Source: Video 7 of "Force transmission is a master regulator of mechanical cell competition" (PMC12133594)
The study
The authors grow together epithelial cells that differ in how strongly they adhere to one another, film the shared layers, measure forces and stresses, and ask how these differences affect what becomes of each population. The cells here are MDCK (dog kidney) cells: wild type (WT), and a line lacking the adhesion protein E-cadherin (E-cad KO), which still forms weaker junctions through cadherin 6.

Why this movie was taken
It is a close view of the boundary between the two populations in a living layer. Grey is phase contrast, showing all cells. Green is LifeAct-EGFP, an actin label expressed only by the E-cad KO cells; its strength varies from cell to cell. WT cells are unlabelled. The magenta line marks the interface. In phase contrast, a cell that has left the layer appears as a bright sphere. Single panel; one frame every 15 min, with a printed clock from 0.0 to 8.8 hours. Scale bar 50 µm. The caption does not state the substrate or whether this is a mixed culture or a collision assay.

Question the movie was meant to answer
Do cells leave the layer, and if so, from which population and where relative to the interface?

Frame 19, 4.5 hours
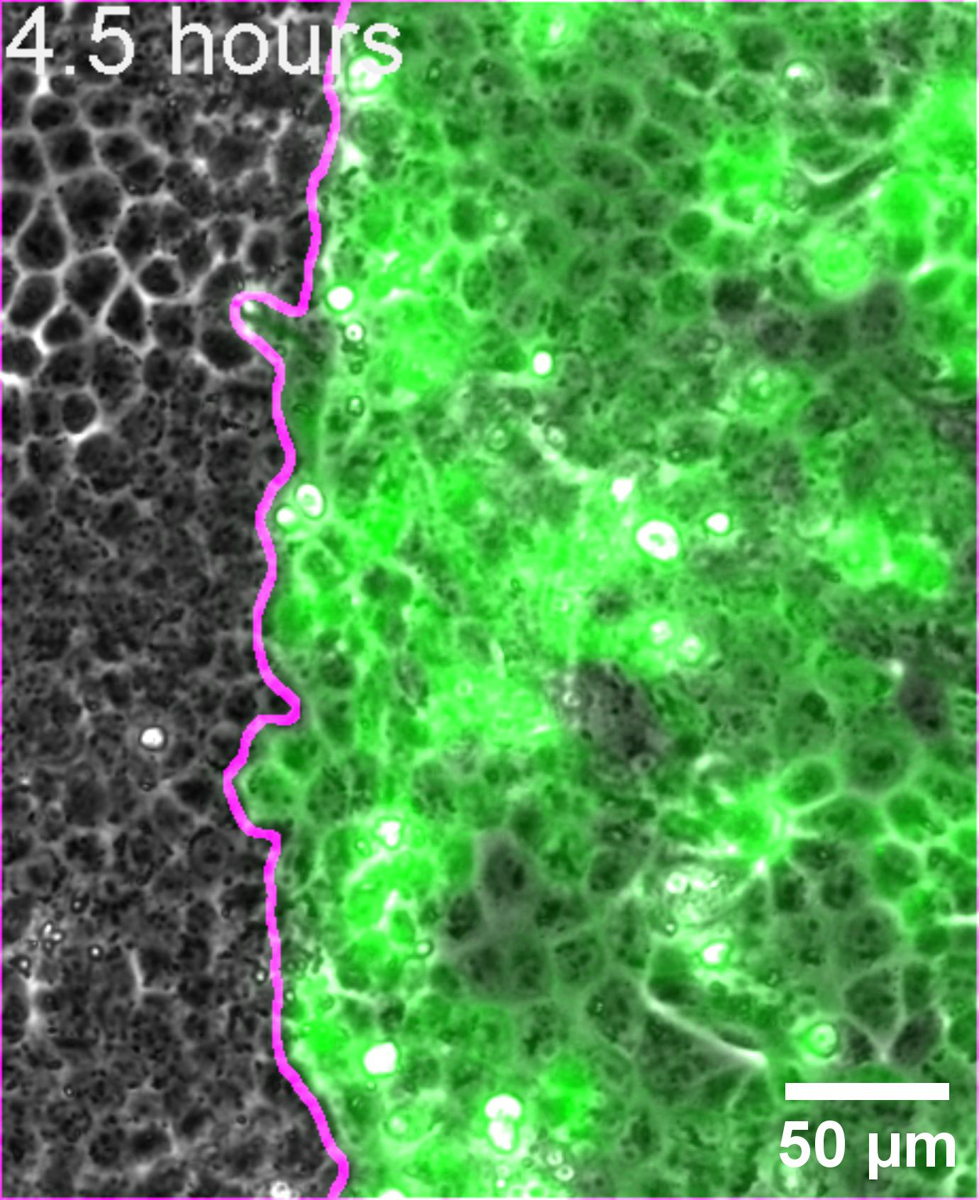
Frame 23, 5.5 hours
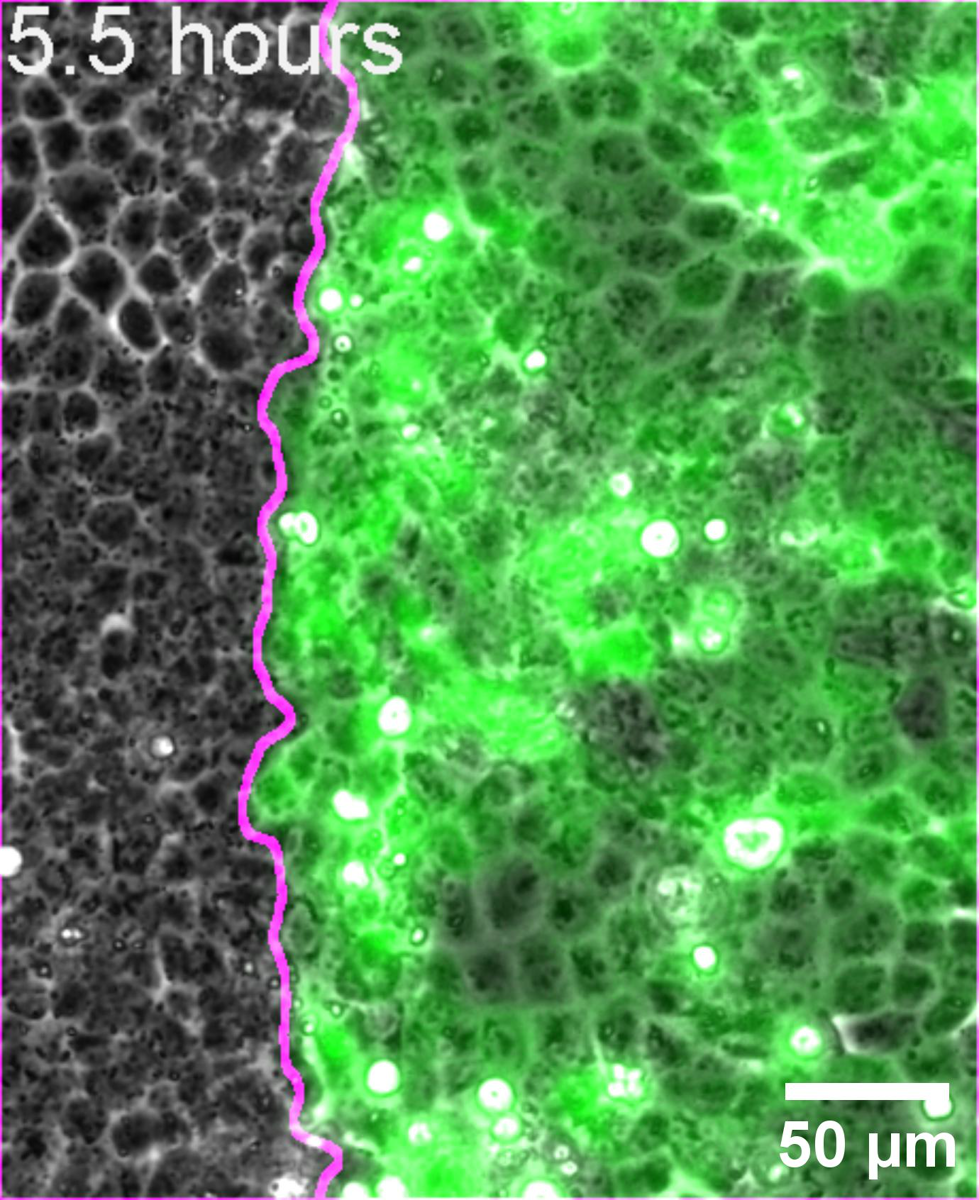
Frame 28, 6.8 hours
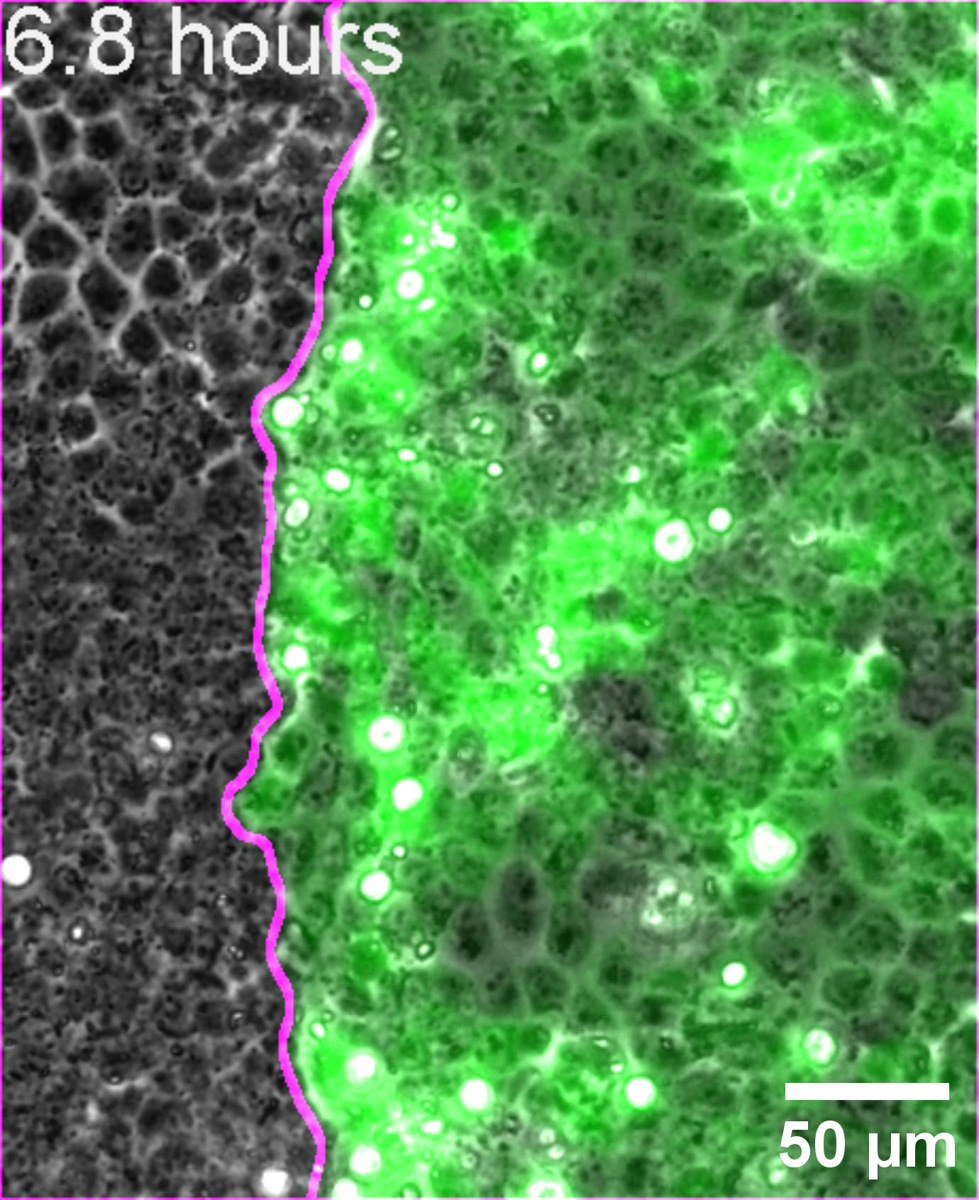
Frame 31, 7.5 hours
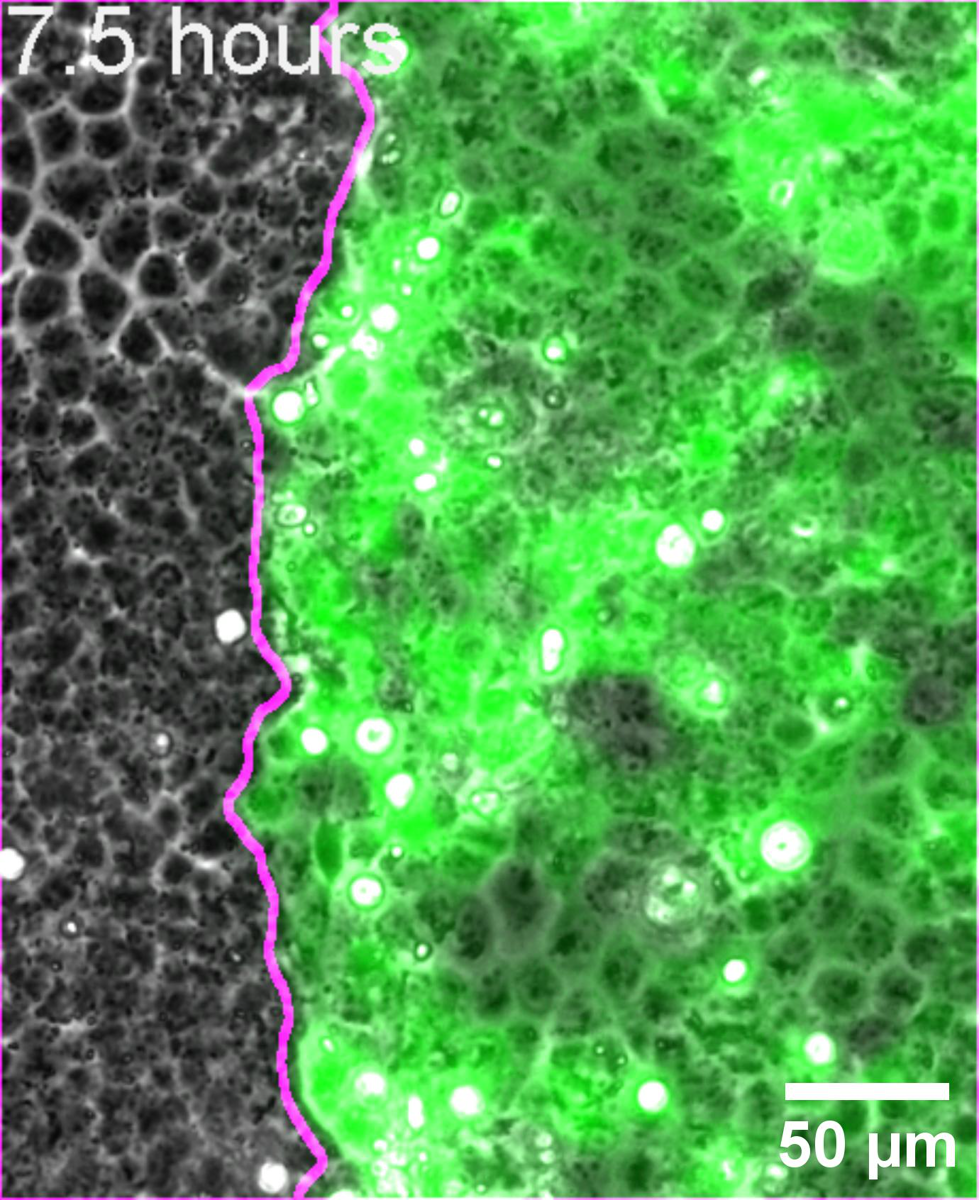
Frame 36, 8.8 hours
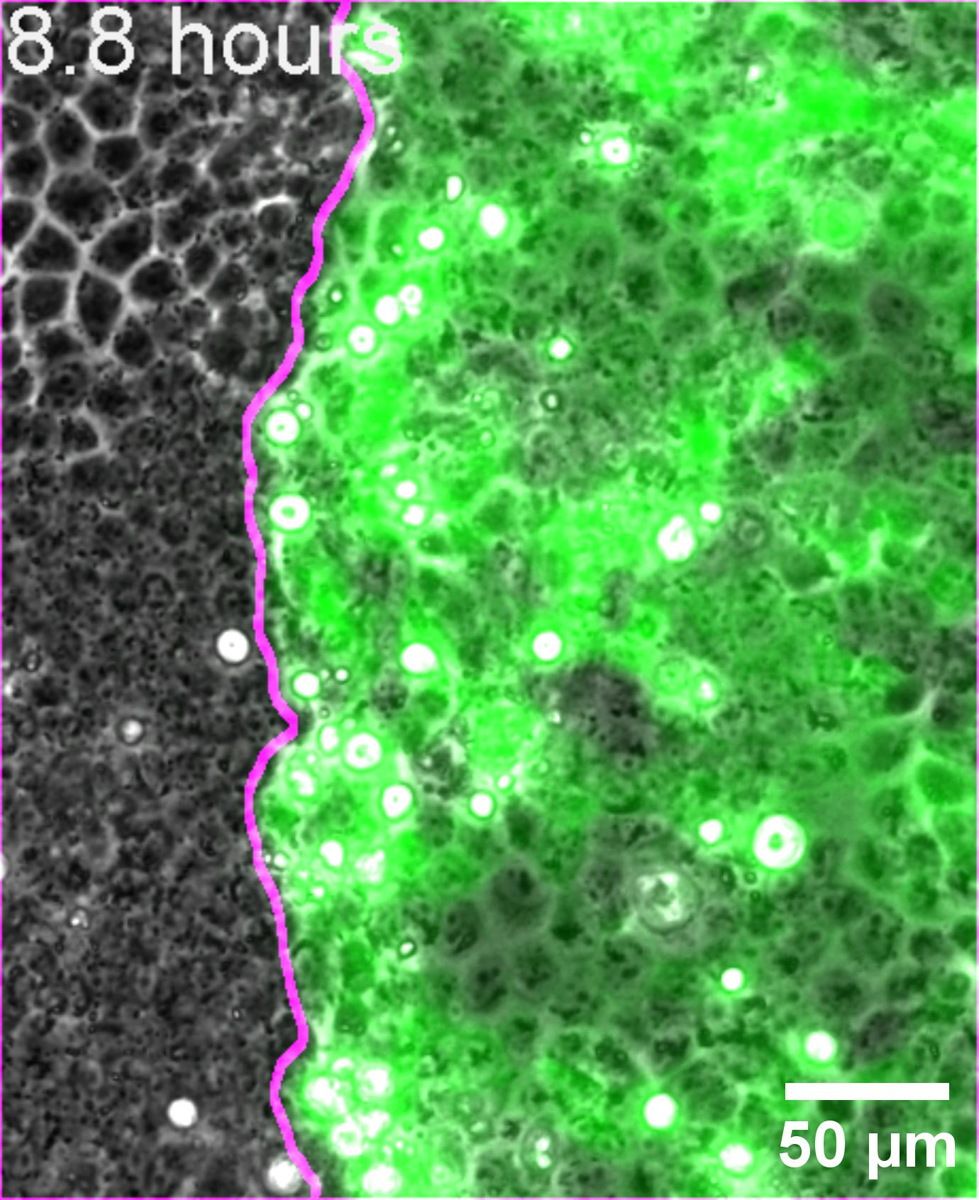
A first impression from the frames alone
A KO bulge flattens before cells break up at the same place. Seen: a KO wedge projects into WT from the start and persists for about 7 hours. Its tip withdraws by roughly 6 µm between about 7.2 and 8.0 hours, and one of the two late clusters of bodies forms just behind it by 8.8 hours. Inference: local straightening of the interface, through line tension or a WT push, may compress or shear the wedge and trigger the burst; a time-varying load would fit better than constant crowding. It is one site, and the displacement is close to the precision of the traced line.

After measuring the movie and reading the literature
Bulge withdrawal does not clearly trigger cell loss
A tongue of weakly sticking cells that pokes into its neighbours does pull back by about 8 µm late in the movie, but cells were already being lost around it hours earlier, and no general link between pull-back and later cell loss was detected in the two movies measured.

What cannot be tested here comes first: no stress map or ablation exists for this field, so cause is out of reach. The one available test, whether local retreat precedes loss, did not support the proposed trigger.

Seen: the flattening is real. Between 7.25 and 8.5 h the tip of the mutant tongue withdraws 8.0 µm and its projection halves, while the mean front barely moves. The green edge, measured without the drawn line, agrees.

The story around it is weaker. The wedge is not a stable structure that finally gives way: it shrinks, grows to 21 µm, retreats 15 µm between 3 and 5.25 h, regrows, and shrinks again. Three rounded bodies already stand behind it by 5.25 h, and at least one more appears before the late retreat. The lower-flank cluster alone starts 0.25 to 0.5 h after the retreat begins, as the reader saw, but when under half of it is done. Two of the wedge's three retreats overlap losses; one has none.

Across the main front, 6 of 23 losses followed a retreat of over 3 µm in the previous hour, against 20% at random places. Keeping only 15 clean detections, 4 of 15 did, and 6 of 15 over 1.5 h, against 22% and 25% (p=0.42, 0.15); outside the wedge, 2 and 3 of 10. These lean the reader's way without reaching significance, as do 11 losses after nine retreats against 7.9 expected. This movie could miss a modest link. Supplementary Video 3 has more power and leans the other way: 35 of 170 against 24% matched, although glowing bodies may bias its edge.

The source paper holds what is secure. Extended Data Fig. 6a appears to show this field with the wedge cluster circled. Supplementary Fig. 6 shows loss at all curvatures, and Fig. 4h stress fluctuations rising some 40 min before loss. Two panels are kinder to the first reader than to me: Fig. 5g shows a mutant island compacting while it loses cells, and Extended Data Fig. 3c shows tension falling before loss is complete. The authors nonetheless conclude that elimination is independent of local compression. Fly work also links contractile interfaces to smoothing and elimination.

My reading, inferred: bulge pulsation and loss are two expressions of an active interface that coincided at this one site. It covers one wedge and two movies, no more.

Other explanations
(1) Retreat or push compresses the wedge and triggers loss (first reader). For: the 3-5.25 h retreat precedes three losses (4.5-5.25 h), the late one overlaps losses from 7.75 h; Fig. 5g and the stress fall in Extended Data Fig. 3c are compatible. Against: 0-1.5 h retreat without loss; losses present before and during the late retreat; no lag in Video 3; the paper's text says KO cells are under tension before and during elimination and that outcome is independent of local compression. 0.13.
(2) Reverse: lost cells free area and the tip is drawn back. For: losses at the rear and notch precede the late retreat; over half the retreat follows the 7.75 h loss. Against: front does not retreat more in the hour after losses in the main movie (p=0.93); Video 3 only leans that way (p=0.33, 0.22). 0.12.
(3) Trace error, drift or halo: green edge and local drift exclude it as the main cause. 0.02.
(4) Steady line tension straightening the front: the wedge regrows twice and the notch reforms at frame 36. 0.03.

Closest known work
PMC12133594 (opened; source) is nearest: same cells and apparently this field. Same: a time-varying load before loss, loss at all curvatures, KO islands compacting with loss (Fig. 5g). Differs: stress rather than front displacement; order of compaction and loss is not tested by lag. What is left as new is only the description of one pulsating wedge and a mostly negative lag test. PMC5282066 (opened): in fly imaginal discs, contractile interfaces smooth, compress small clones and eliminate single cells; different tissue, clone-size dependent, no bulge-withdrawal timing in the passages read. PMC10214399 (abstract only): MDCK boundaries fluctuate against boundary shortening; no loss. PMC9257086 (abstract only): model of collective squeezing of infected cells.

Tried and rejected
The first line extractions were contaminated or failed and were replaced by a minimum-cost path. Far-field KO drift is about 9 µm left by 4 h, so local drift was used. A possible precursor, a cell turning dark in phase and bright green one frame before breaking up, looked striking by eye (frames 21, 31, 35) but over 15 losses its green percentile was 0.57 against 0.5, so it was dropped. Loss detection needs four frames of persistence, so the last losses are excluded; 8 of 24 detections were imperfect and the test was repeated without them. That list was made by eye after the first test. In Video 3, detections were not checked one by one and the glow of extruded bodies can bias the KO edge outward, hiding retreat; so its opposite-signed values are not interpreted. Retreat sites were chosen by threshold and losses share fields, so p values are descriptive.

